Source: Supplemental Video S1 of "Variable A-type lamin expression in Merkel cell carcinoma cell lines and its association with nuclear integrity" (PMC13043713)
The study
The authors compare A- and B-type lamins, nuclear shape and nuclear envelope integrity in human Merkel cell carcinoma cell lines with and without Merkel cell polyomavirus.

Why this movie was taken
To follow nuclear integrity in living cells of a virus-negative, adherent line. Cells were transfected with EYFP carrying a nuclear localization signal (NLS-EYFP, shown green), so the signal reports where this nuclear-targeted protein is. Brightness differs between cells. Single fluorescence panel, IncuCyte Zoom, 20x, 24-48 h after transfection. One image per 15 s, 494 frames, about 2 h. The printed clock appears to be minutes:seconds with the hours left out, so it restarts each hour; the last frame, 03:15, fits 2 h 3 min 15 s. No scale bar is seen in the first and last frames.

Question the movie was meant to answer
Does the distribution of the nuclear-targeted EYFP within each cell change over time, and if so, how and when?

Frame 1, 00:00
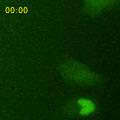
The nuclear envelope of these Merkel cell carcinoma cells is being tested as a diffusion barrier. Two membranes, pierced by pore complexes and backed by a lamin meshwork, enclose the chromatin. Importins carry NLS-EYFP inward through the pores faster than it leaks out, so an intact interphase nucleus is bright against a dim cytoplasm. A tear would let the reporter spill into the cytoplasm within seconds to minutes, and in other cell types ESCRT-III and BAF then reseal the hole and import slowly refills the nucleus. Mitotic envelope breakdown also releases the reporter, so cell rounding and division must be told apart from rupture.

At the start, the lowest cell holds its reporter in a compact, sharply bounded, deeply indented nucleus, with only a faint haze beside the notch that is probably its cytoplasm. Its barrier therefore seems intact despite the abnormal shape; the indentation may reflect a weak lamina or pressure from the cytoskeleton or centrosome region. The neighbour above it carries a weak, spread-out signal with no clear nuclear edge, as does the cell partly in view at the top. Those cells could have leaky nuclei, be in mitosis, express little reporter or lie out of focus; one frame cannot decide.

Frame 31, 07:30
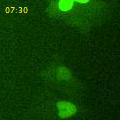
The middle cell is concentrating its reporter back into one nucleus, probably because its envelope has regained a working barrier and importins are refilling it. NLS-EYFP was spread through the elongated cell at first. A faint nuclear patch emerged by about 02:30 to 03:45, then sharpened gradually while the surrounding cytoplasm dimmed, leaving a rounded nucleus at 07:30. Minutes-long recovery fits import after a rupture that happened before filming, though the tear and its resealing were not seen. Mitotic exit is less likely, since the cell stays elongated and yields no second nucleus; a focus change could contribute.

The lowest nucleus keeps its reporter while its deep notch opens into a shallow, broader one, so its envelope deforms without obvious leakage. At the top, a very bright lobed nucleus, or two adjoining nuclei, enters as the field shifts. The earlier haze there was therefore probably this cell's cytoplasm and does not show a leaky nucleus.

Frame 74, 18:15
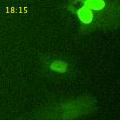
The lowest cell's nuclear envelope probably ruptures twice here, first partly and then almost completely. At 10:30 its nucleus loses roughly 40% of its NLS-EYFP signal within one 15-second interval and haze appears in the cytoplasm around it, while the middle nucleus is unchanged, so focus is an unlikely cause. Importins then win back most of the loss by 14:45, as expected if a small hole sealed quickly. At 15:00 reporter spills out beside the notched nucleus, and by 15:15 it fills an elongated cell body with no clear nuclear edge, where it remains at 18:15. Escape within about 30 seconds fits free diffusion through a sizeable hole, which import cannot offset. The cell stays elongated and does not round up, which argues against mitotic breakdown. The first repair may have left a weak site, perhaps at the notch, but the tear itself is not resolved.

The middle nucleus keeps gaining reporter over about ten minutes as its cytoplasm dims and it becomes oblong, which strengthens the reading of resealing followed by import. Loss is thus faster than recovery. The top cell's paired lobes turn and shift but stay intensely filled; their saturated signal would hide a minor leak.

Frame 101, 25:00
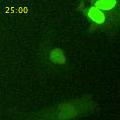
Two neighbouring nuclei lose their barrier within 15 seconds of each other. At 20:45 the lower of the top cell's two nuclear compartments abruptly dims and NLS-EYFP lights up the angular cytoplasm around it, while the upper compartment stays intensely filled. At 21:00 the middle nucleus drops to about 60% of its signal and reporter hazes the cell body. Both are probably ruptures rather than loss of focus: the top cell's outline becomes crisper as it brightens, and the middle nucleus is still sharp when the top cell spills. The near-coincidence may be chance, though a shared mechanical disturbance is possible. Both reseal quickly. The lower compartment is intensely filled again by about 22:00, and the middle nucleus regains its edge within a minute and nearly all its signal within about three. The unequal loss in the top cell favours two separate nuclei, though a thin bridge is possible.

The lowest cell recovers far more slowly. A faint nuclear patch strengthens from about 20:30, and by 25:00 one rounded nucleus stands out from a cytoplasm that still holds much reporter. Return to a single nucleus, with no rounding or division, supports rupture over mitosis. The deep notch is not evident in the refilled nucleus, but the blurred edge makes this uncertain.

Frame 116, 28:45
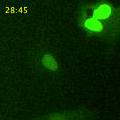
The lower of the top cell's two nuclear compartments has probably ruptured again, about six minutes after its leak at 20:45, and resealed. At 26:45 NLS-EYFP is still packed into both lobes, with only faint cytoplasmic signal. At 27:00 the reporter lights up the angular cytoplasm, and the lower lobe has dimmed while the upper stays more intense. The middle nucleus remains sharp, so a general focus change is an unlikely cause. By 28:00 the lower lobe is intensely filled again, and by 28:45 its cytoplasm is dimming, consistent with importins recapturing the spill. The leak was probably small or short-lived; saturation hides how much was lost and how complete recovery is. Repeated failure of the same compartment suggests that sealing restores the barrier without removing its weakness. The lobes' unequal loss again favours separate nuclei, or a bridge too narrow for fast exchange, although they now appear joined by a broader neck.

The middle nucleus lengthens into a teardrop without leaking. The lowest cell keeps its weak nuclear pool until it drifts partly out of view, so its further recovery cannot be judged.

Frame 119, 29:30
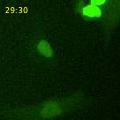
The lowest cell still has a working but incompletely refilled nucleus about 14 minutes after its probable rupture. A shift of the whole field brings it back into view with a single nuclear pool of NLS-EYFP, while its long processes on both sides still hold reporter. Importins are therefore holding a nuclear excess without having cleared the cytoplasm. Import may simply be slow, or a residual leak may be working against it. The persistence of one nucleus in a spread cell again argues against mitosis. Its soft edge could be partly focus, so the return of the notch cannot be judged.

In the top cell, both compartments stay intensely filled and the cytoplasm beside the lower one fades slightly, consistent with continued recapture after the brief leak, though the change is small. The middle nucleus keeps its reporter and its sharp edge. No new rupture is visible in these 45 seconds.

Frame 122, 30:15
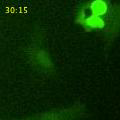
The middle cell's nuclear envelope has abruptly ruptured again. Its nucleus is still sharply filled with NLS-EYFP at 29:45, but by 30:00 it has lost about 40% of its signal and most of its contrast, and the reporter fills the cell body and a process extending toward the top of the field. Escape within one 15-second interval fits free diffusion through a sizeable hole, which importins cannot offset. The neighbouring nuclei keep their reporter at 30:00, so focus loss is unlikely, and the spread cell shape argues against mitosis. The same nucleus spilled nine minutes earlier, at 21:00, and if its refilling at the start followed a tear it has now failed three times; resealing restores the barrier but probably not the underlying weakness.

A faint nuclear patch remains at 30:15. It could be retained reporter, greater cell thickness or the first re-import, and it is too early to call resealing.

The top cell's two lobes stay filled and joined by a neck. A round space beside them excludes the reporter and is probably a vacuole. The lowest nucleus is partly out of view after the field shifts.

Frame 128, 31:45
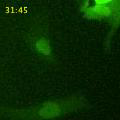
The lower nuclear compartment of the top cell has ruptured a third time, about three and a half minutes after the leak at 27:00. It is packed with NLS-EYFP at 30:15, but by 30:30 its reporter has spread into the cytoplasm and then makes a thin process, barely detectable before, easier to see. The earlier repairs were therefore probably weak. This loss looks more complete than the previous two, when the lower lobe stayed visible against its cytoplasm. The upper compartment stays intensely filled, which favours separate nuclei or a connection too narrow for fast exchange, although saturation could hide partial loss. A slightly brighter patch where the lower compartment lies at 31:30 may be early re-import.

The middle nucleus has probably resealed: the faint patch gains an edge by 30:45, then brightens as the cytoplasm dims, leaving a clear nucleus by 31:45. The patch at 30:15 thus marked the nucleus. Its barrier recovered within about a minute, as after the spill at 21:00 and much faster than the refilling at the start, perhaps because this hole was smaller or closed sooner.

The lowest cell still holds one nuclear pool with reporter in its processes, so its recovery remains incomplete.

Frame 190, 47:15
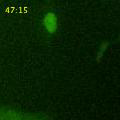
The middle nucleus ruptures and reseals once more, now on a shortening interval. It is sharply filled at 34:30, but at 34:45 it has lost almost half its NLS-EYFP signal to the elongated cell body, less than five minutes after its spill at 30:00. The lowest nucleus does not dim, so focus is an unlikely cause. An edge returns by about 35:30; the nucleus then gains reporter until about 42:00 as its cytoplasm clears, and it lengthens into a smooth oval without leaking again. Import therefore continues for minutes after the barrier returns.

The lowest cell probably loses its barrier again at the end. Its nucleus kept filling as its processes dimmed and is sharply bounded at the field edge, with dark spots that are probably nucleoli, through 46:45. At 47:00 it is abruptly replaced by reporter spread through a broad, tapering body, which persists at 47:15. The view is partial, but the loss falls within one 15-second interval.

The top cell's lower compartment has refilled by about 34:15, so its third tear also closed. The tip of its process swells and brightens around 37:00 to 38:00 and thins again, which could be another small leak or local thickening. The cell then leaves view, except for its process.

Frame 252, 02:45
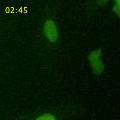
The middle nucleus ruptures twice more within three minutes. It is sharply filled with NLS-EYFP until 51:30, then dims at 51:45 and loses nearly half its signal by 52:00 as reporter hazes the cytoplasm around and below it. Import restores a clear edge by 53:30, but at 54:45 the haze returns and the nucleus dims again. From about 55:45 it regains its edge and brightens through 02:45, now past the hour. The top cell's process stays crisp during both losses and the lowest nucleus does not dim with them, which argues against focus. A second spill so soon after the first suggests an incomplete or fragile seal. One oval nucleus persists throughout, so mitosis is unlikely.

The lowest cell regains a nuclear edge from about 48:00, and by 52:15 its nucleus is well filled and its cytoplasm has faded, supporting rupture followed by repair.

The tip of the top cell's process brightens several-fold by 51:30, after another spill from its nucleus or because the tip itself contracts and thickens. It then spreads into a lobed body. Its thin tether is last seen at about 54:15. With no distinct nuclear peak, this body may be a motile cytoplasmic extension or a detached fragment, although a separate small cell remains possible.

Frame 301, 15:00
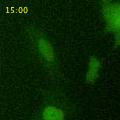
The middle and lowest nuclei fail again within about 15 to 30 seconds of each other late in this interval. The middle nucleus first leaks mildly at 03:45 and refills by about 07:00. From 12:15 to 12:30 it loses its edge and NLS-EYFP spreads along the cell; an edge returns by 13:30, is lost again at 13:45, and is firm once more by 15:00, while both processes still hold reporter. The barrier is thus reopening faster than import can clear the spill. The lowest nucleus, with dark spots that are probably nucleoli, shows brief haze near 05:15, then a clear loss at 12:45, and largely refills by 14:00, suggesting a smaller or sooner-sealed hole. It was still sharp when the middle nucleus first spread, and the small body stays crisp, so focus does not explain the losses.

The top cell probably re-enters, with intensely filled nuclear compartments from about 05:45 to 12:00. At 14:00 its visible cytoplasm brightens abruptly, which fits another spill, although its nucleus is by then out of view.

The small body lengthens, with a bright knob forming repeatedly at its lower tip, then shortens and widens with no nuclear peak or visible tether. It is probably a motile cytoplasmic fragment with a working cytoskeleton.

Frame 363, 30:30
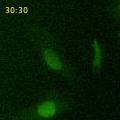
The middle and lowest nuclei each fail about three times, out of step with one another. The middle nucleus has a crisp edge at 17:30, leaks mildly at 19:45, recovers, spills at 22:00, partly recovers, and spills again at 23:45; by 25:00 it has almost merged with a reporter-filled, elongated cytoplasm. Each loss takes one or two 15-second intervals. The small body stays crisp throughout, so focus is an unlikely cause. A nuclear edge returns from about 26:00 and the cytoplasm dims by 30:30, consistent with resealing and re-import of NLS-EYFP. Recovery is slower after this run of tears, perhaps because several holes, or one that keeps reopening, must be closed.

The lowest nucleus is bright and notched until 20:45, with a dark spot that is probably a nucleolus. It loses much of its reporter at 21:00 to 21:15, refills by 25:00, then drops at 25:15 and again at 26:15, when its processes on both sides fill; it has largely refilled by 30:30. The notch fades as reporter first escapes, which may reflect pressure relief, though nuclear rotation could hide it.

The small body narrows into a strip with frayed, forked ends and still no nuclear peak, supporting a motile fragment. The top cell is too far out of view to judge.

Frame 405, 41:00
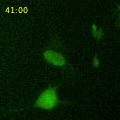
The lowest cell loses its nuclear barrier twice more. At 33:15 its nucleus drops to about half its signal within one 15-second interval as NLS-EYFP lights up the cytoplasm and processes; it has refilled by about 35:00 and becomes a smaller, intense nucleus with dark spots, probably nucleoli, by 39:15. Between 39:30 and 39:45 the reporter escapes again, and by 41:00 it fills a compact, angular cell body with no clear nuclear edge. The long processes fade rather than brightening, so the cell is probably also contracting or retracting them. Contractile force could have torn the envelope, but early mitotic rounding is now harder to exclude, as is contraction at the onset of cell death; return to one nucleus would favour rupture.

The middle nucleus keeps importing after its last repair, sharpening and brightening as its cytoplasm clears.

The small body thins at its waist while its contents gather toward the upper end. The thread between the parts is last seen at about 38:30, leaving two pieces. Neither has a nuclear peak, which supports a motile cytoplasmic fragment pulling itself apart, although a thread too thin to detect may still join them.

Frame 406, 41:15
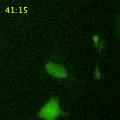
The lowest cell's reporter remains spread through its cytoplasm about 90 seconds after it left the nucleus, so neither resealing nor re-import is evident. In these 15 seconds NLS-EYFP fills the blunt extension pointing toward the middle cell a little more strongly, and a short process on one flank becomes easier to see, while the centre of the body stays brightest with no sharp nuclear edge. Since the release itself was already complete, this is more likely a small change in cell shape than continued escape, and the central excess is probably the thickest part of the cell. An angular body with processes is not yet the smooth sphere of mitotic rounding, but so short a step cannot separate rupture, early mitosis and contraction before death. The cell is now partly cut off by the field edge after a shift of the whole view.

The middle nucleus moves with the field and keeps its reporter and its crisp oval edge, so its latest repair is holding.

The two fragment pieces keep their spacing, with no visible thread between them. The upper piece's signal looks more concentrated at its tip, but this change is too small and brief to interpret.

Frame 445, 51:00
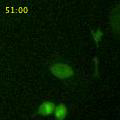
The lowest cell constricts into two lobes, so its reporter release near 39:30 may have been mitotic envelope breakdown rather than another tear. It withdraws most of its processes and becomes a compact, rounded body with NLS-EYFP throughout and no nucleus by 46:00. A cleft appears at 47:15 and is deep 15 seconds later, as an actomyosin ring could produce. By 51:00 each lobe has a bright inner peak, band-like in one and lying across the axis between them, which is probably reporter concentrating around compact chromatin. Its earlier leaks returned to one nucleus and still fit rupture. The timing is hard to reconcile with normal mitosis: release to cleavage takes under eight minutes, whereas in another human line (DLD-1) breakdown to metaphase alone takes about 23 minutes (PMC6195577). A severely abnormal division, or contraction and blebbing in a dying cell with nuclear fragments, are therefore both open.

The middle nucleus stays sharply oval with a clear cytoplasm, so its repair holds; its gradual dimming shows no matching spill.

The upper fragment spreads forked protrusions while the lower thins to a faint strand, neither with a nuclear peak.

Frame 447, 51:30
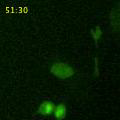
The two lobes of the lowest cell continue to concentrate NLS-EYFP into their inner peaks. That would fit envelope reassembly followed by renewed import in daughters, but also reporter held in condensing nuclear fragments. In the lobe that trailed a process, the band across the axis between the lobes becomes brighter and more compact while the surrounding cytoplasm looks slightly darker; the other lobe's inner peak also stands out more. The gain over 30 seconds is modest, but it goes the same way in both lobes. Much reporter remains cytoplasmic, so concentration has only begun. The band-like shape probably reflects compact chromatin. The lobes remain close together, and whether a bridge still links them cannot be seen, so completed division is not shown.

The middle nucleus shows no spill into its cytoplasm, so its repair still holds; its slightly softer edge is within focus variation. The upper fragment's fork becomes narrower and more Y-shaped, consistent with continuing protrusion and retraction, while the lower strand is essentially unchanged.

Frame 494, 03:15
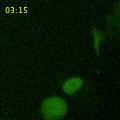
The lowest cell does not produce two stable daughters. Its two lobes first concentrate NLS-EYFP further into bright inner bodies, then draw together from about 54:00 and lie inside one round cell by 56:45. At 58:45 the inner peaks dissolve, mostly within 15 to 30 seconds, leaving uniform reporter in a larger, dimmer sphere that stays so. Failed cytokinesis, with furrow regression and then loss of the new nuclear barriers, could explain this, but cell death fits at least as well: contraction, blebbing and condensed contents, then swelling. In apoptosis, caspases cleave pore proteins and lamins and make the envelope leaky (PMC7184752). Death would also explain the implausibly fast division. Total reporter barely changes when the peaks dissolve, so the plasma membrane still holds; the rounded cell rising from focus could add to the smoothness.

The middle nucleus stays filled and sharply edged as it shortens, turns and nears this cell, so its latest repair holds to the end.

The lower fragment strand pinches off a tiny, fading remnant by about 55:30; its main part shortens toward the upper piece and is continuous with it by about 00:45, suggesting a thin thread had always joined them.

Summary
The nuclear envelope lets importins hold NLS-EYFP in the nucleus. When it tears, the reporter spills into the cytoplasm, and once the hole is sealed, import refills the nucleus. Times are h:mm:ss.
- Middle cell: it began with spread reporter and had refilled its nucleus by 0:07:30. It then lost reporter abruptly about eleven times: at 0:21:00, 0:30:00, 0:34:45, 0:51:45, 0:54:45, 1:12:30, 1:13:45, 1:22:00 and 1:23:45, with milder leaks at 1:03:45 and 1:19:45. Each time a single nucleus regained at least part of it, and it was intact at the end.
- Lowest cell: it leaked partly at 0:10:30, ruptured at 0:15:00 and refilled over more than 20 minutes. Further losses came at 0:47:00, 1:12:45, 1:21:00, 1:25:15, 1:26:15 and 1:33:15.
- Top cell: its lower nuclear compartment leaked at 0:20:45, 0:27:00 and 0:30:30, and refilled each time.

From 1:39:30 the lowest cell released its reporter again, rounded, became two-lobed at 1:47:15, and drew back into one body by 1:56:45. It ended as a uniform sphere, through either failed division or death.

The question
Yes, the distribution changes, repeatedly and reversibly, in three cells. Loss is abrupt, usually within one or two 15-second intervals, while recovery takes from about a minute to more than twenty. Most losses hit one cell while its neighbours stay sharp, so focus does not explain them. The clearest evidence is the middle cell: nuclear at 0:29:45, spread at 0:30:00 and nuclear again by 0:31:45. In lamin A/C-deficient mouse fibroblasts, recovery half-times fell into groups near 13 and 67 minutes (PMC4962089), so several recoveries here are fast. Repeated tears in the same nucleus suggest that sealing does not remove the weakness. The movie answers clearly that the reporter redistributes, but only partly why. It marks neither envelope nor chromatin, and saturation, drift and cells leaving view blur several events. The last release, from 1:39:30, is unresolved. By file order this is probably the MCC26 movie (S2), since the other 494-frame movie comes first. Comparing lamins or virus status needs other data.

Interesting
1. The top cell's two nuclear compartments leak unequally (0:20:45, 0:27:00, 0:30:30): only the lower one visibly spills. They could be separate nuclei or lobes joined by a neck too narrow for fast exchange. I am fairly sure of the unequal loss, less of the anatomy, because the signal saturates. Confocal imaging with a lamin or envelope marker, plus photobleaching one lobe, would test this.

2. A small body without a nuclear peak, apparently derived from the top cell's process, forks, thins and shortens after its tether disappears from view at about 0:54:15. It may be a motile cytoplasmic fragment. I am fairly confident it moves, but less that it is detached or anucleate. Membrane and DNA labels would tell, and actin inhibitors would test what drives it.

3. The lowest cell's two lobes draw back together after repeated leaks. This could be furrow regression, giving a tetraploid cell, or death following nuclear damage. Less than eight minutes from release to cleavage is very fast for a human division, which leans toward death. Yet the sphere keeps its reporter, unlike the dying cell in the paper's MKL-2 movie, which loses most of it within about six minutes. H2B and tubulin markers with a caspase reporter and a membrane-integrity dye would separate these, and filming many cells would show whether earlier ruptures predict it.

